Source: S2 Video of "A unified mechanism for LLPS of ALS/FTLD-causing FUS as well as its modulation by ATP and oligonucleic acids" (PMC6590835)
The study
The authors use NMR and differential interference contrast (DIC) microscopy on purified FUS, a 526-residue protein linked to ALS and frontotemporal dementia, and on pieces of it. They ask what drives its liquid-liquid phase separation in the test tube, and whether and how ATP, related small molecules, a short RNA and two single-stranded DNAs affect it.

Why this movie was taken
It belongs to a series in which full-length FUS is imaged alone or with different amounts of nucleic acid. Here a 12-mer RNA (UAGUUUGGUGAU) is present at a FUS:RNA molar ratio of 1:2. There are no cells: the sample is 50 µl of tag-free recombinant protein at 20 µM in 5 mM sodium phosphate, pH 6.0, with 1 mM MgCl2, at 25 °C; the methods say ZnCl2 was also added to full-length FUS. Single grey DIC panel with no fluorescent label; round objects are what the caption calls liquid droplets. No clock or scale bar is visible in the frames supplied; frame interval and pixel size are not stated.

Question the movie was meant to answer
With RNA at this ratio, are droplets present, and what are their number, size and behaviour over time?

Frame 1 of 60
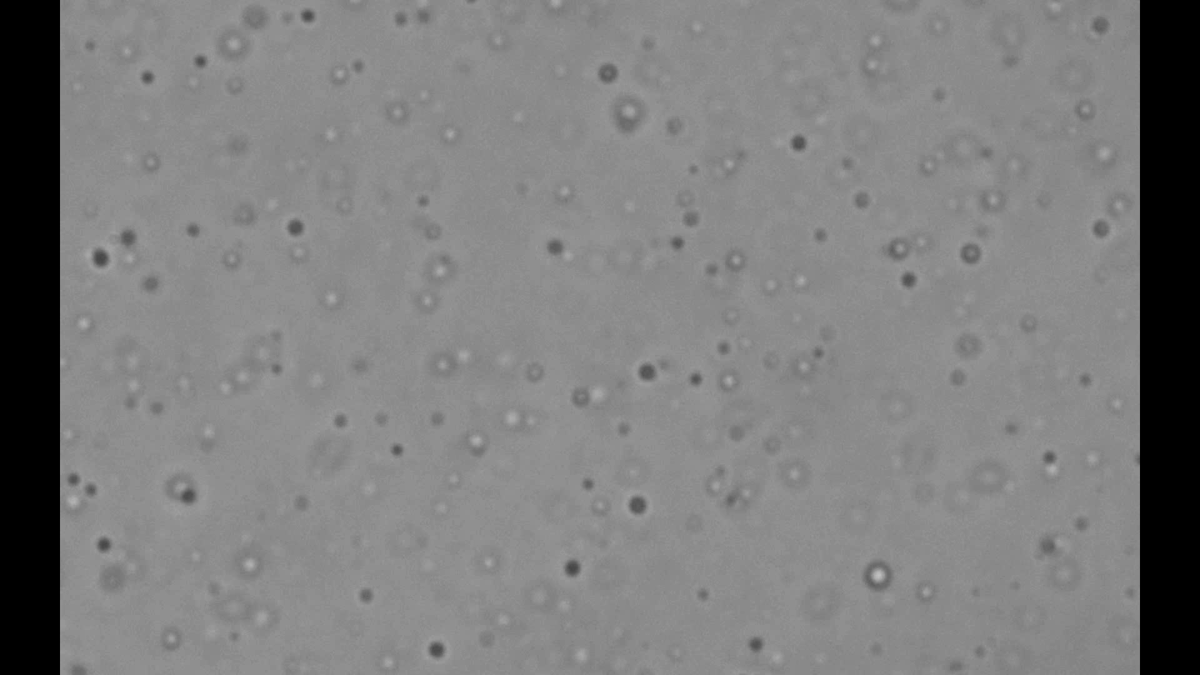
Purified FUS has demixed here into many small droplets, so a twofold molar excess of the 12-mer RNA (about 40 µM against 20 µM protein) has not abolished phase separation. FUS joins a tyrosine-rich, prion-like N-terminal domain to arginine/glycine-rich (RGG) segments, an RRM and a zinc finger; the added zinc probably keeps that finger folded. Other work shows that tyrosine–arginine contacts between chains, including cation–π interactions, help hold FUS condensates together. RNA binds the RRM, zinc finger and RGG regions. In related systems, a little RNA bridges protein chains and promotes droplets, while excess saturates the binding sites, shifts the charge balance and dissolves them. The movie asks where the 1:2 ratio falls on that curve.

The droplets are round, as surface tension would make a liquid, and mostly separate, spread through the depth of the sample: the compact dark discs and the ringed, bright-centred profiles are probably similar bodies at different focal heights, so ring width is not droplet size. Some profiles touch or overlap, but these may lie at different depths rather than be fusing. One frame cannot establish fluidity, or whether droplets are growing or dissolving, and without a label RNA inside them cannot be seen.

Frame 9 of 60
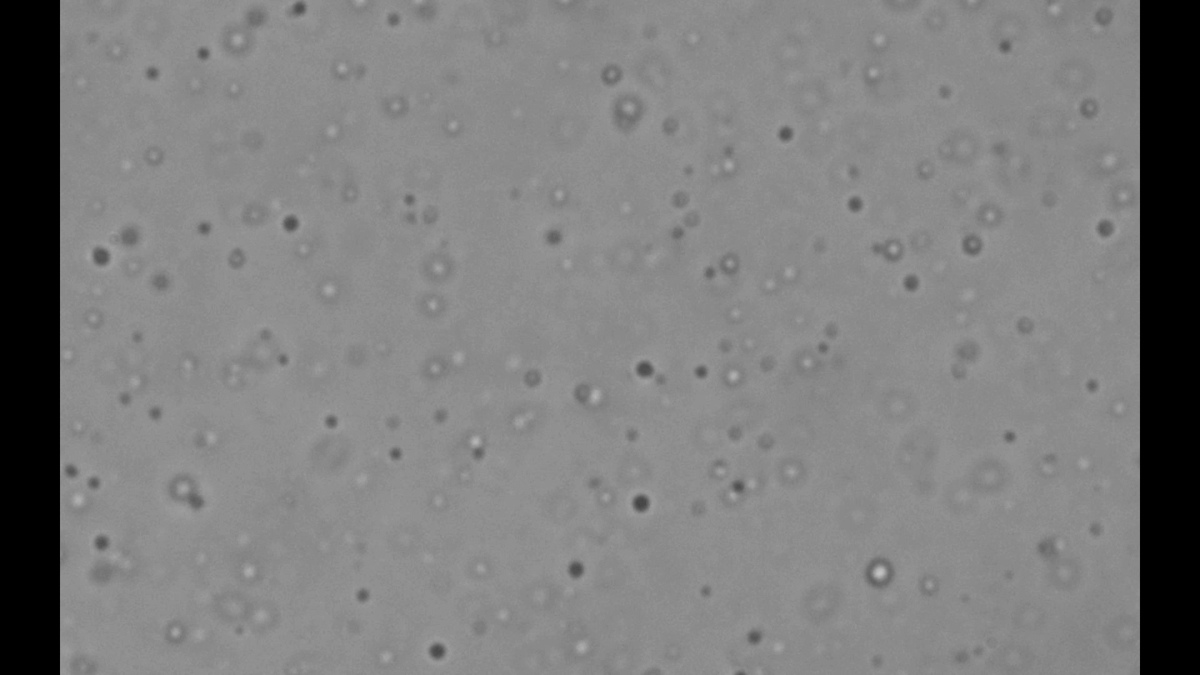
The FUS droplets are diffusing freely in a still solution, and the droplet population has not visibly grown, dissolved or thinned. Neighbours take short steps in unrelated directions and sometimes double back, as Brownian motion predicts; flow would carry them together. Several compact discs sharpen or fade as droplets wander through focus, which says nothing about protein leaving or entering them.

Close contacts are brief and reversible. Right of centre, a small disc that overlapped a ringed droplet drew clear of it, then came back against its edge. Below-left of the centre, a dark disc and a bright-centred droplet did the same, both intact. Toward the lower left, a disc that lay across a ringed droplet has slid to its rim but still overlaps it. I see no clear coalescence. Either few droplets truly touch, or they meet without merging; RNA bound to their surfaces could add charge repulsion, but that is a guess. Free motion does not show that their interiors are liquid.

Several broad, faint rings barely move. They may be droplets or other material held on or near glass far from focus, rather than free bodies like the rest.

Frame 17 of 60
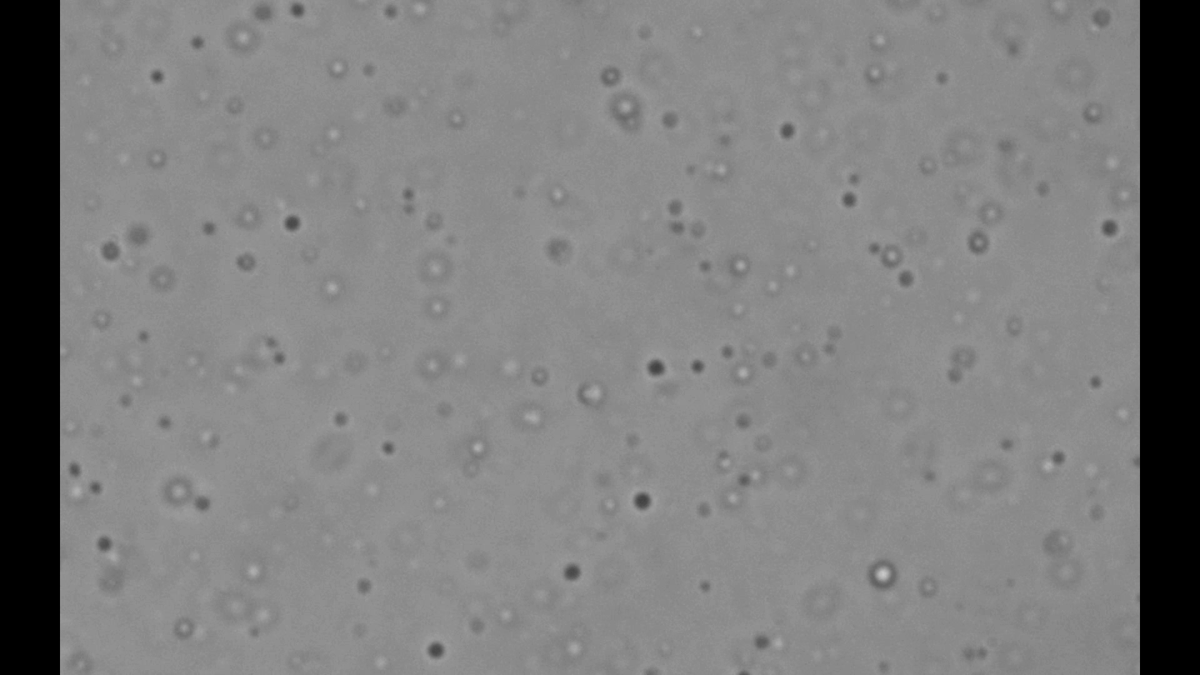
The FUS droplets are still diffusing independently, with no visible loss or growth of the population, so at this RNA ratio the condensed phase persists over the interval. Close approaches keep ending in separation: the small disc beside a ringed droplet right of centre comes up against it and moves off again, and the ringed droplet and disc near the lower left edge have also drawn apart. Any attraction between these surfaces is therefore too weak or brief to hold them, or the droplets pass at different depths.

The best candidate for a lasting contact is a pair just below the centre, whose side-by-side profiles now overlap within one rounded outline. Coalescence would make one slightly larger sphere, but the bright spot is still off-centre, so one droplet may simply lie above the other. If they part again, they did not fuse.

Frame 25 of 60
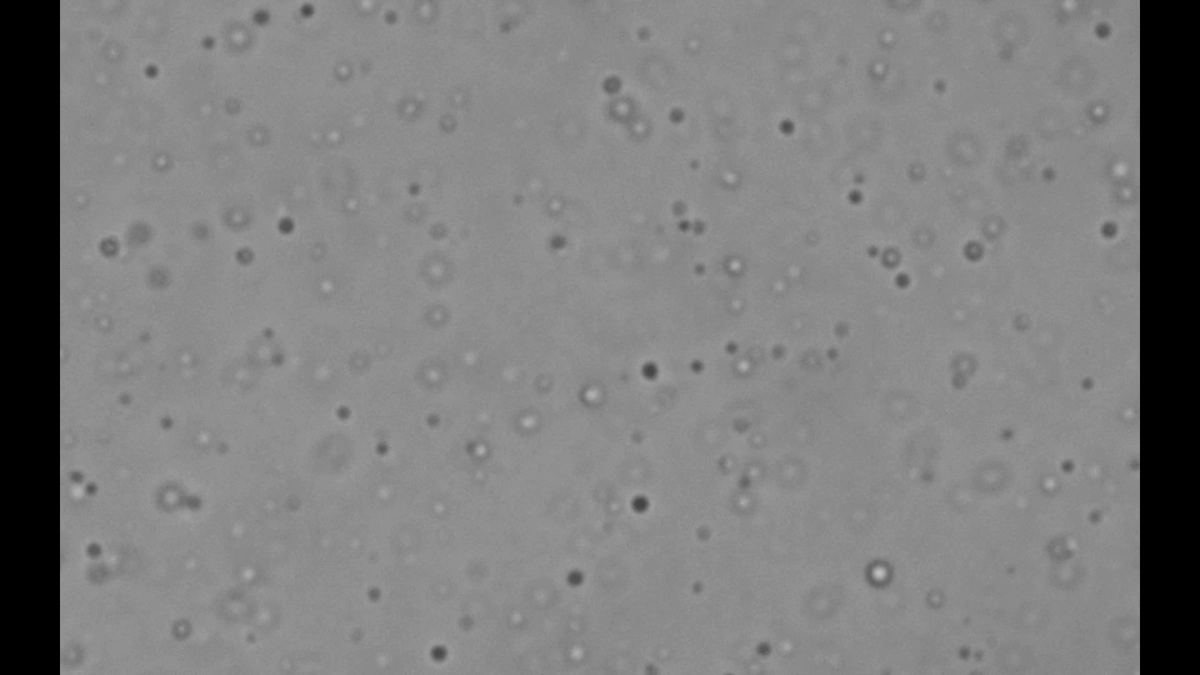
The FUS droplets keep diffusing with no visible loss or growth of the population, so the condensed phase is still stable at this RNA ratio. The pair just below the centre has not parted, but its fusion is doubtful. At frame 19 its dark and bright members lay distinctly side by side again; the darker one then moved to the lower left, and only in the last few frames have the two shown as one ringed profile, nearly symmetric but still darker toward the left. Coalescence would give one rounded droplet, yet a droplet passing under or over another would look the same for a moment.

Elsewhere, overlap again proves a poor sign of fusion. Two compact discs above the centre slid together into one elongated profile around frame 23 and are distinct again two frames later, side by side. The ringed droplet and its lower lobe, above the centre, now show as two ringed droplets, still touching. The small disc right of centre met its ringed neighbour once more and moved off. No lasting merger has appeared so far; a surface barrier from bound RNA remains a guess, since differences in depth could explain these passes.

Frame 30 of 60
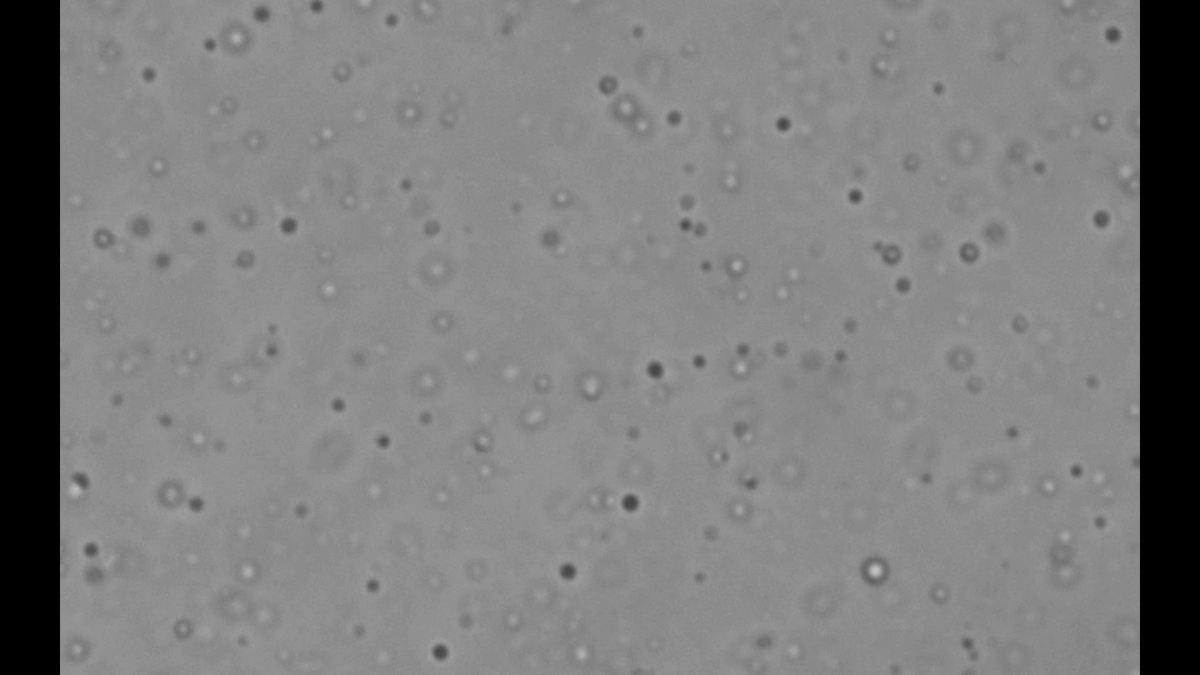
The FUS droplets are still diffusing independently, with no visible growth or loss of the population, so the condensed phase persists at this RNA ratio. The pair just below the centre does not look like a completed fusion: its nearly symmetric profile at frame 25 was brief, and the darker part has since shifted from the upper left of the bright spot to its lower left and then below it. A liquid sphere that had finished rounding up should not show this, so two droplets are probably still passing or circling each other.

Other contacts have ended. The ringed droplet and disc toward the lower left have separated, as has the overlapping pair right of centre. The two discs above the centre remain distinct, so contact or close proximity lasts without visible merging.

The main new event is at the left edge. Two dark discs, separate until now beside a third, bright-centred droplet, touched end to end at about frame 26; their joint profile has since shortened and thickened with no gap left between them. That is how liquid droplets begin to coalesce, but a doublet tilting out of the plane would also shorten. If they have fused, the profile should stay single and grow rounder; if they only overlap, they should part.

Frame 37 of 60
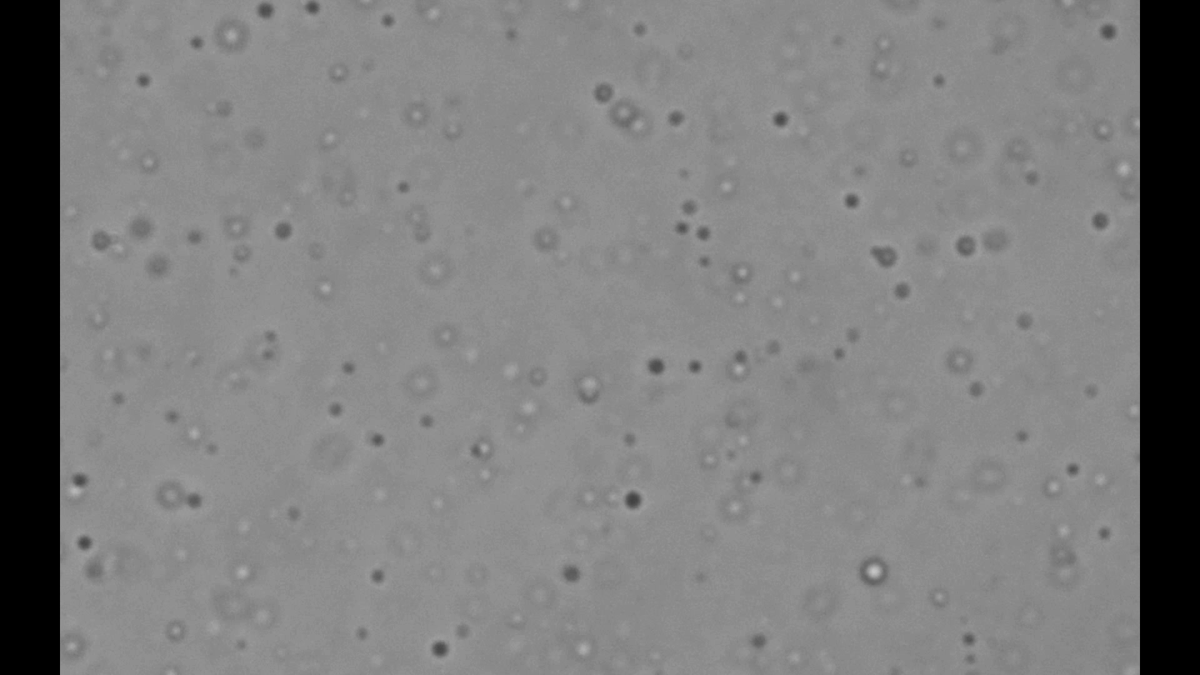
The FUS droplets remain dispersed and keep diffusing, with no visible growth or loss of the population, so phase separation still persists at this RNA ratio. At the left edge, two droplets have probably begun to coalesce: the dark discs that touched end to end now form one compact, slightly oval dark droplet, wider across its short axis than either disc was and no longer showing a neck. A doublet merely turned toward the viewer would not be wider than one disc, although blur makes that test imperfect. The bright spot beside it is a third droplet that was there before they met.

Right of centre, the small disc that had repeatedly met its ringed neighbour now forms a bump on that droplet's upper left, and the two have drifted together within one pear-shaped outline for several frames. Surface tension should draw in the bump if their interiors are joined and liquid; its persistence suggests adhesion, overlap in depth or slow, viscous fusion, which an unknown frame interval cannot separate.

The two discs above the centre that had stayed in contact have parted intact, so that contact was reversible. The pair just below the centre still shows a distinct dark member beneath the bright spot, which argues against fusion.

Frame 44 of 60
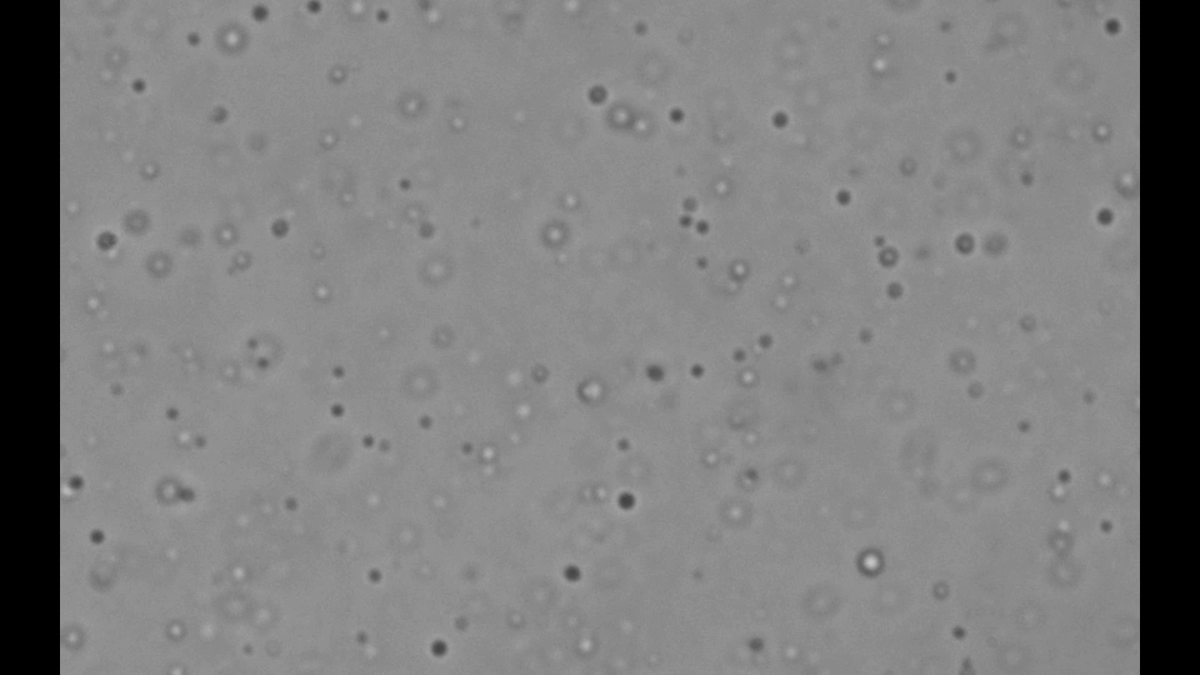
The FUS droplets keep diffusing without visible growth or loss of the population, and the bump-like contact right of centre has proved reversible. The small disc came off its ringed neighbour by frame 40 with both members intact, and only a narrow gap separates them now. That rules out completed coalescence: they had stuck weakly, or simply overlapped in depth. Two other disc-and-bright-spot pairs, right of and below-left of the centre, have also separated.

The left-edge droplet behaves differently. It has stayed a single dark body since its two discs met, oval by a varying amount but never stretched back to their end-to-end length. That supports coalescence, with rounding slow or incomplete.

The pair just below the centre still shows two members, the darker one having shifted from below the bright spot to its left. Such long companionship may reflect weak adhesion, but it is not the rounding expected of finished fusion. A dark disc near the centre has become larger and oval over the last few frames, perhaps because a second droplet has moved against or across it, though no second member can be told apart. The ringed droplet and disc toward the lower left have met again but remain distinct.

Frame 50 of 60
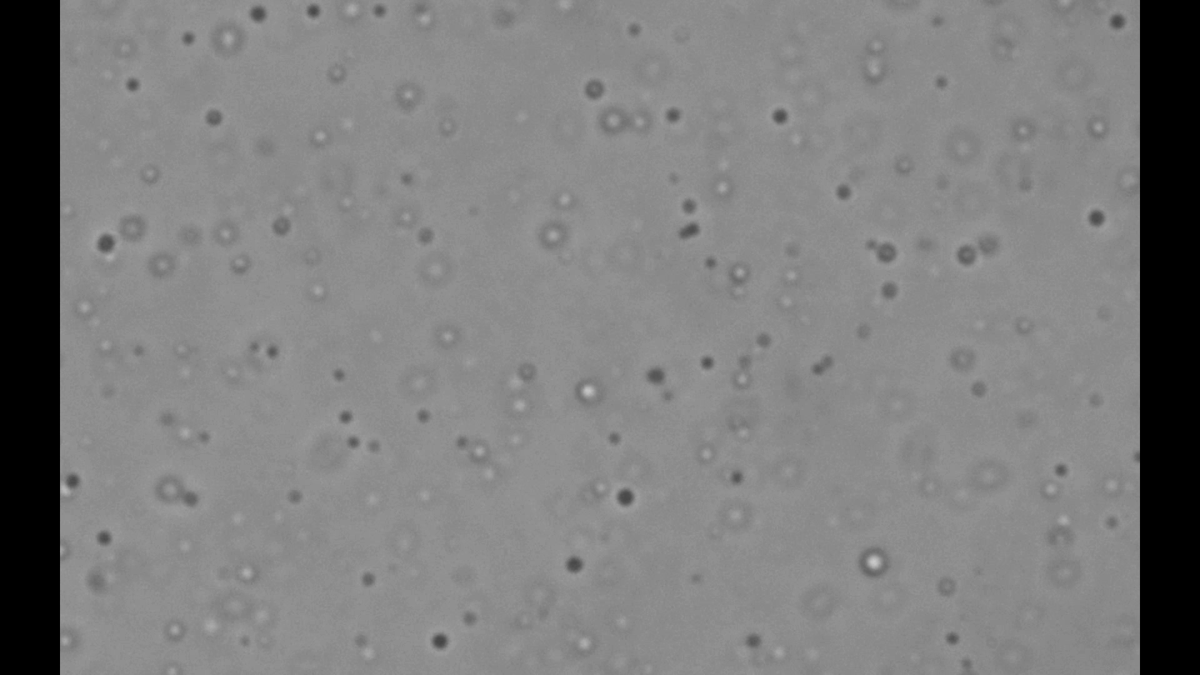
The FUS droplets remain dispersed and diffusing, with no visible growth or loss of the population, so this RNA ratio still supports a condensed phase. The best new test of fusion is above and right of the centre: two small discs stayed side by side, then closed within the last frame into one elongated, two-lobed profile. Both were similarly dark and compact, so they probably lie at nearly the same depth, making true contact more plausible than in most earlier pairs. Liquid coalescence should now round them up; reversible contact should let them part.

The oval disc near the centre has not rounded, which favours two adhering or overlapping droplets over rapid fusion. The pair just below the centre looks symmetric again, but it did so at frame 25 and then showed two members, so this is not evidence of merging. Right of centre, the small disc touched its ringed neighbour again and shifted around its edge without being absorbed.

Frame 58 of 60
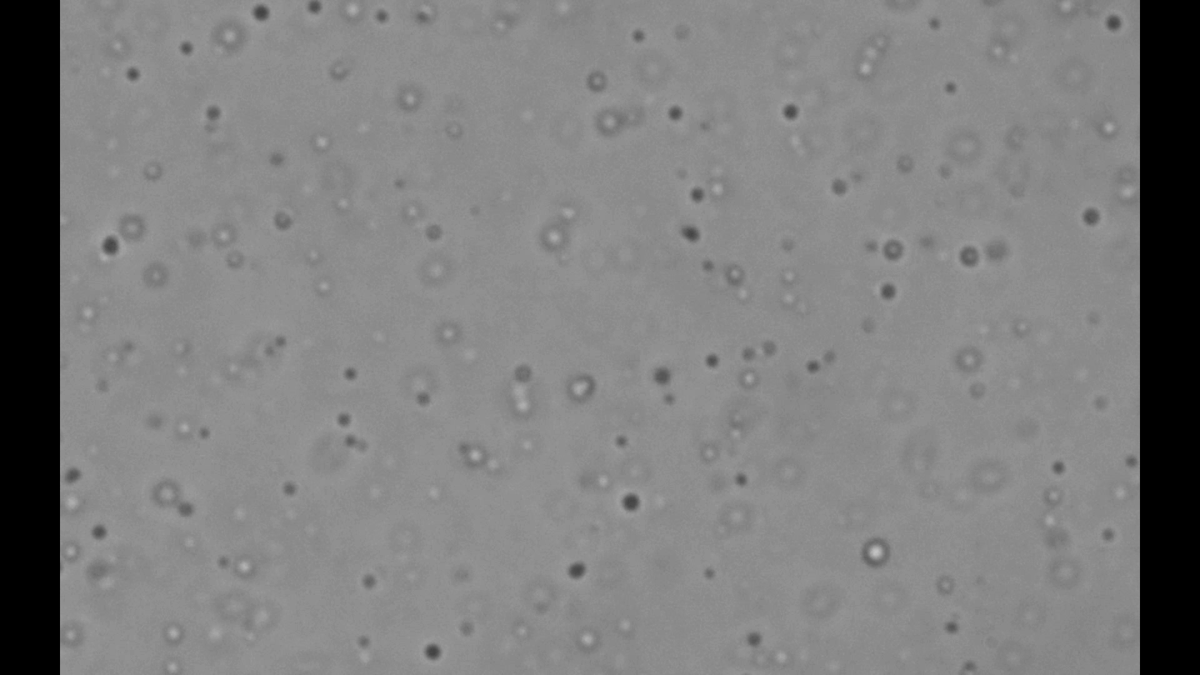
The FUS droplets still diffuse with no visible growth or loss of the population, so the condensed phase persists at this RNA ratio almost to the end of the movie. The two small discs above and right of the centre have probably begun to coalesce. At frame 52 they were still two members joined at a waist; by frames 56 to 58 the profile has shortened by about a quarter to a third, filled its waist and become wider than either disc alone, though it is still oval. A tilted doublet would shorten too, but should not widen much. Rapid liquid fusion would have rounded it already, unless the frames are close together in time.

At the left edge, the bright-centred droplet has drifted away from the dark body beside it, which stays single and oval. The overlap with that neighbour was therefore reversible, while the two discs that met there have not come apart.

The disc near the centre looks nearly round for now, without any second member having been told apart, so its earlier oval shape remains unexplained. The pair just below the centre, symmetric at frame 50, shows two bright spots within one outline. Other contacts were reversible: two touching discs right of centre have parted, and the small disc has again left its ringed neighbour.

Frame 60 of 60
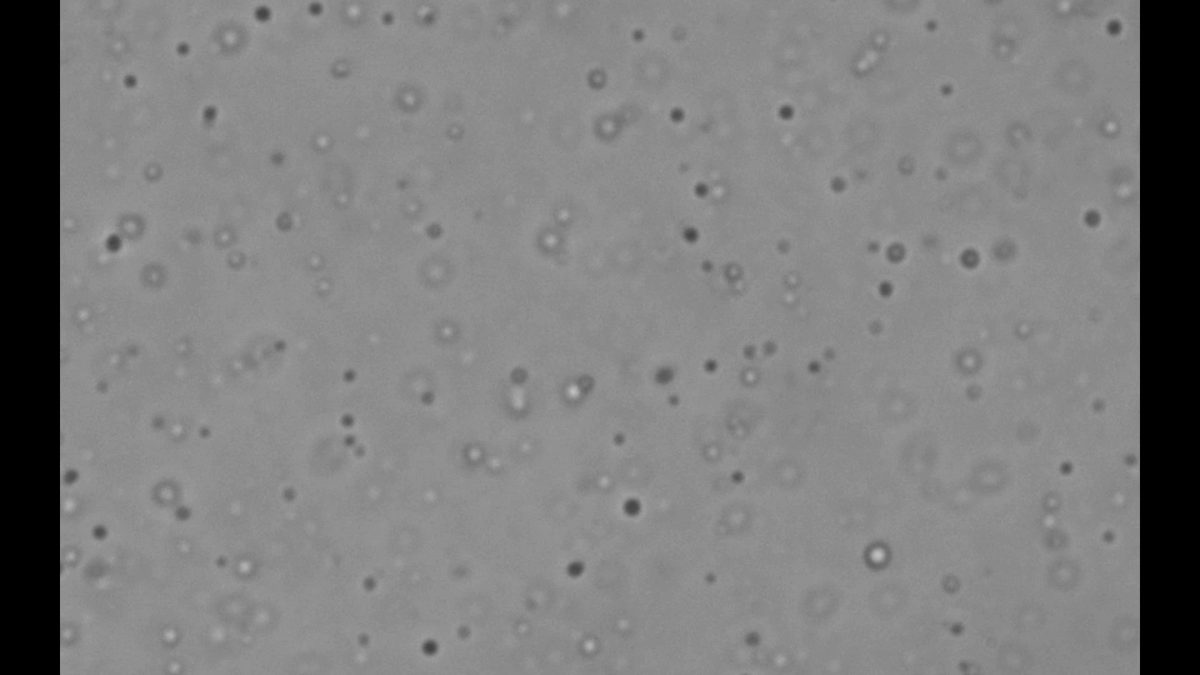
The FUS droplets are still dispersed and diffusing at the end of the movie, with no visible growth or loss, so the condensed phase has persisted throughout at this RNA ratio. The pair just below the centre did not fuse: a dark disc now sits distinctly at the upper right of its bright-centred partner. Their long association suggests weak adhesion, or droplets wandering past each other at different depths.

The two small discs above and right of the centre now form one nearly round profile, about a quarter wider than either was. That is the width expected if two equal droplets pool their volume in one sphere, so coalescence is likely, although a doublet turned end-on cannot be excluded without later frames. At the left edge, the other probable fusion product is still single and oval. The disc near the centre is oval again.

The movie therefore shows a stable droplet population with many reversible encounters and two probable fusions. The fusions suggest at least some internal fluidity, but neither is proven. In the companion movies, FUS alone gives far fewer droplets and RNA at 1:10 leaves almost none, so this ratio probably lies where RNA promotes condensation.

